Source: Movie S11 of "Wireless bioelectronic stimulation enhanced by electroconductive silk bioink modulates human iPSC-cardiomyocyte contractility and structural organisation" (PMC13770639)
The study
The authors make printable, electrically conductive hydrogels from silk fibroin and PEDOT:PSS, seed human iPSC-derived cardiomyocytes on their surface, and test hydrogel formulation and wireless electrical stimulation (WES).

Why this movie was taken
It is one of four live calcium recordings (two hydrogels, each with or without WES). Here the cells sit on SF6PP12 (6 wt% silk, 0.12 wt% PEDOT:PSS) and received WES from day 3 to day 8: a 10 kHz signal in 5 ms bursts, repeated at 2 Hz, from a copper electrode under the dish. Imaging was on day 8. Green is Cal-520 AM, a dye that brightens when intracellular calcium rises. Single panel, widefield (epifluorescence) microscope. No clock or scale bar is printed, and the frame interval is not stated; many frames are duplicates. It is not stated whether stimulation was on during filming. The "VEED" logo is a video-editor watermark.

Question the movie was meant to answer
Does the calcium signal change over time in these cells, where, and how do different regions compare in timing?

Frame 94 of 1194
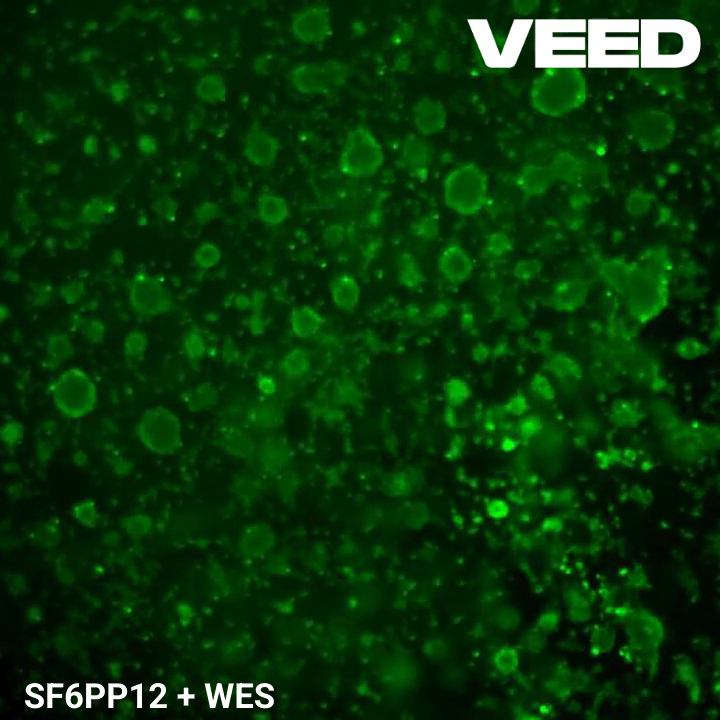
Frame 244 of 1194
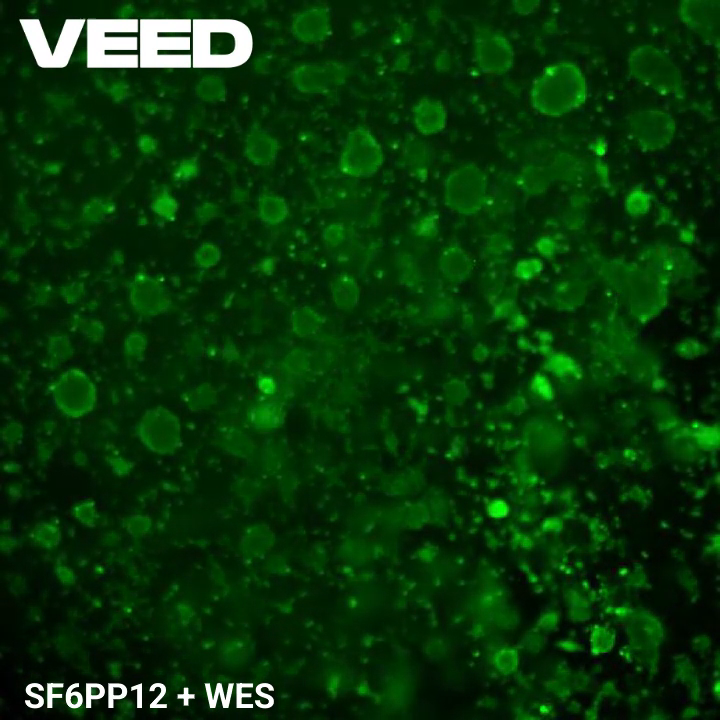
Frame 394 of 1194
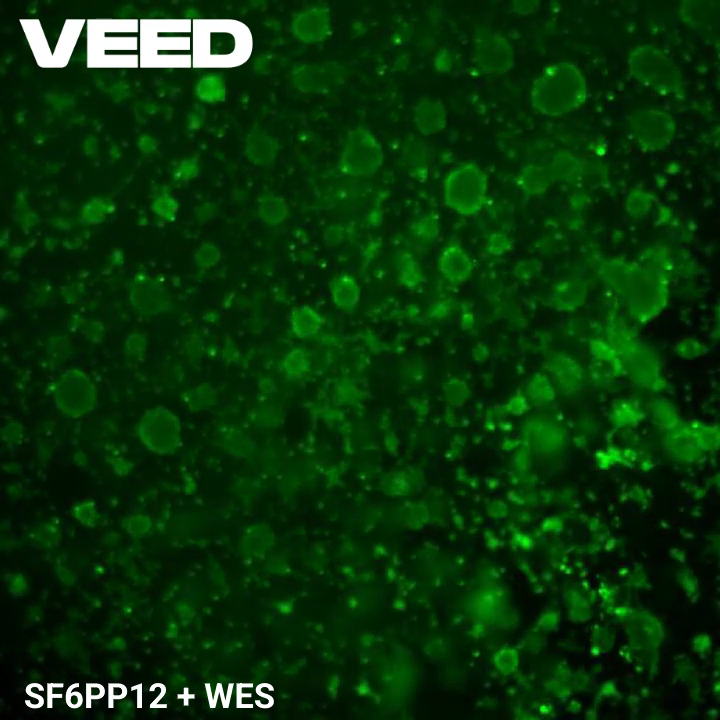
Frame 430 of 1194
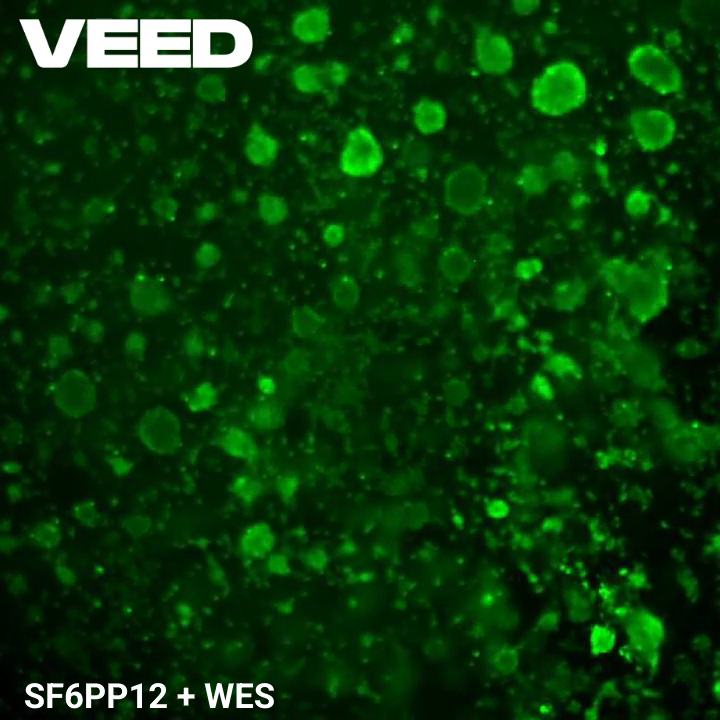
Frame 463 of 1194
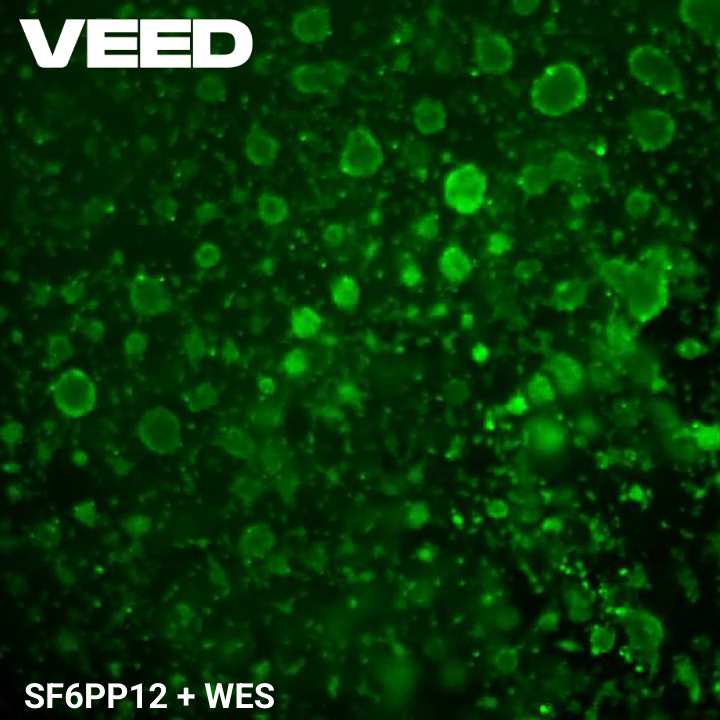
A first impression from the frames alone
A faster top cell drives the upper network with dropped beats and rate-dependent delay, like cardiac conduction block in a handful of round cells. The notes count fifteen beats of the top cell against nine of the network. Top-cell beats 50-72 frames after a network beat are never followed; those at 80 or more are. After the shortest followed interval (about 80 frames) the delay from the upper bodies to the left-hand body grows from about 11 to about 23 frames: at frame 273 the upper bodies are bright and the left-hand body dim, and it is bright by 307. Two clocks that only resemble each other should show neither a cut-off interval nor a delay that depends on it. From established physiology, poorly coupled heart cells recover excitability slowly and conduct early beats late. My inference is that a few weak gap-junction contacts limit this network, so synchrony here is set by junction recovery rather than by lack of excitability. The premature beat is a single example.

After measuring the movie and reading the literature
Dropped beats and late early-beats between heart-cell clusters
In one recording of human stem-cell heart cells, a network of bodies follows a faster-beating neighbour on 8 of 9 beats, ignores six beats that come too soon after its last one, and passes on the single earliest accepted beat late; the cause is untested.

What could not be tested comes first. The movie has no pacing, ablation, blocker or voltage signal, so who drives whom, and why beats fail, remain inference. Figure 7 of the paper, which shows this experiment, could not be opened. None of three other calcium movies shows the effect.

What is seen: a small body at the top fires 15 times and a network of 45 marked spots fires nine times. All nine network beats lie close to a top beat (p<0.002). The top leads on eight. On one of those, another body fired before both; on the ninth, at frame 900, the top has no lead. It is therefore the clear first mover on seven of nine.

Six top beats arriving 51-70.6 frames after a network beat are dropped, leaving no calcium rise in the nearest network bodies; those at 73.3 or more are followed. The gap is about the timing jitter, narrower than the reader's. Beats after a drop are late by construction, so the fair count is nine first attempts: six dropped, three followed, no overlap, p=0.012, in the same movie that suggested the idea.

The network's earliest accepted beat reaches the left body 23 frames after the upper bodies, against 10-14 on the other eight. Most of the excess lies in one gap, where delay runs 17, 10, 7, then 5-8 frames as intervals lengthen. That trend is borderline (p=0.057) and rests mainly on one beat.

Across all four links found in this movie, three drop beats and two show clean delay growth. The strongest was not in the reader's note: an unrelated pair with one drop at 96 frames and seven delays falling from 16.5 to 7.3 (rho -0.93, p=0.004). Another link has a cut-off with no delay growth. The top link's delay also tends to fall with interval, yet its earliest followed beat is ordinary, so the idea that dropping and slowing belong to separate links rests on one beat and stays weak.

Recovery-dependent conduction between weakly linked bodies fits best (0.75). Weak gap junctions as the cause are not shown (0.3): slow membrane recovery would give the same timings, and a close study of human heart-cell grafts favours field effects. That study already has dropped beats and lengthening delay in these cells with this dye. What remains new is a spontaneous example within one culture.

The paper's text averages peak delays over corresponding transients at two regions and mentions neither effect. In this recording delay depends on interval, so an averaged velocity may hide it. Stepped pacing of the top body would settle the question.

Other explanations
(1) Unconnected clocks: 0.02. Against: shift p<0.002, and no overlap at the cut-off. 
(2) Network is its own pacemaker, entrained or phase-reset by the top: 0.13. For: frame 900 without a top lead, irregular top cycles of 60-118 frames. Against: network fires with the top on 9 of 9. 
(3) Hidden third source: 0.1. For: frames 900 and 418, off-field and under-logo tissue unseen, (358,27) early at 900. Against: top fires alone six times, with (259,70) following 15 of 15. 
(4) Arithmetic artefact (delay = period minus interval): rejected, interval+delay varies with CV 0.17-0.26. 
(5) Uniform slowing by premature beats: disfavoured; on the one early beat near bodies keep their offsets and most added delay is in one gap. 
(6) Pacing by WES while filming: unlikely. For: not excluded, since frame rate is unknown and the 2 Hz period in frames cannot be set. Against: no clear locking at nine trial periods, bodies at unrelated rates, Methods say spontaneously beating. 
(7) Field-effect or hydrogel-mediated coupling rather than gap junctions: a mechanism within the best reading, about 0.15; untested here, argued for hiPSC-CM grafts in PMC12477673.

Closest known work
Nearest, PMC12477673 (opened): Cal-520 imaging of hiPSC-CM tissue in rabbit heart; intermittent entrainment at 2:1 to 4:1, one Wenckebach-like preparation, field-effect coupling favoured. Same: dropped beats and lengthening delay in the same cell type and dye. Left as new here: it occurs spontaneously between bodies in one culture on a conductive hydrogel, with delay plotted against interval; one recording. 
PMC12900431 (opened): hiPSC-CM spheroids paced by light, phase resetting, locking and refractory block; imposed pacing. 
PMC3123623 (opened): cardiomyocytes linked by fibroblasts, slow conduction and lost synchrony; no interval dependence in passages read. 
PMC4585316 (opened): slow conduction in stem-cell cardiomyocyte strands, no block. 
PMC4710702 (opened): regional calcium synchrony in IPS-CM clusters; passages read do not treat block. 
PMC4267181 (abstract only): simulated premature impulses and block at low gap-junction conductance. 
Rate-dependent delay and Wenckebach or 2:1 block are textbook (established knowledge).

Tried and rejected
Phase locking of the top body to nine fixed periods: nothing clear, and not decisive. Residual calcium as predictor of block: overlaps (blocked at 11.4, followed at 12.5 grey levels). Reset of the top body: cycles 60-118 after followed and 67-84 after blocked beats, no clear shift. U2 to U2b delay: no trend. Corrected from my first draft: the top-link trend (rho -0.74) is NOT due to the frame-900 beat; dropping it from the listed values of a check leaves rho about -0.75 (hand calculation, n=7), so 'unchanged delay at the top link' was too strong. Dropped-beat links in three other movies: none, though the same search finds four links in the main movie. Fig. 7: not available.

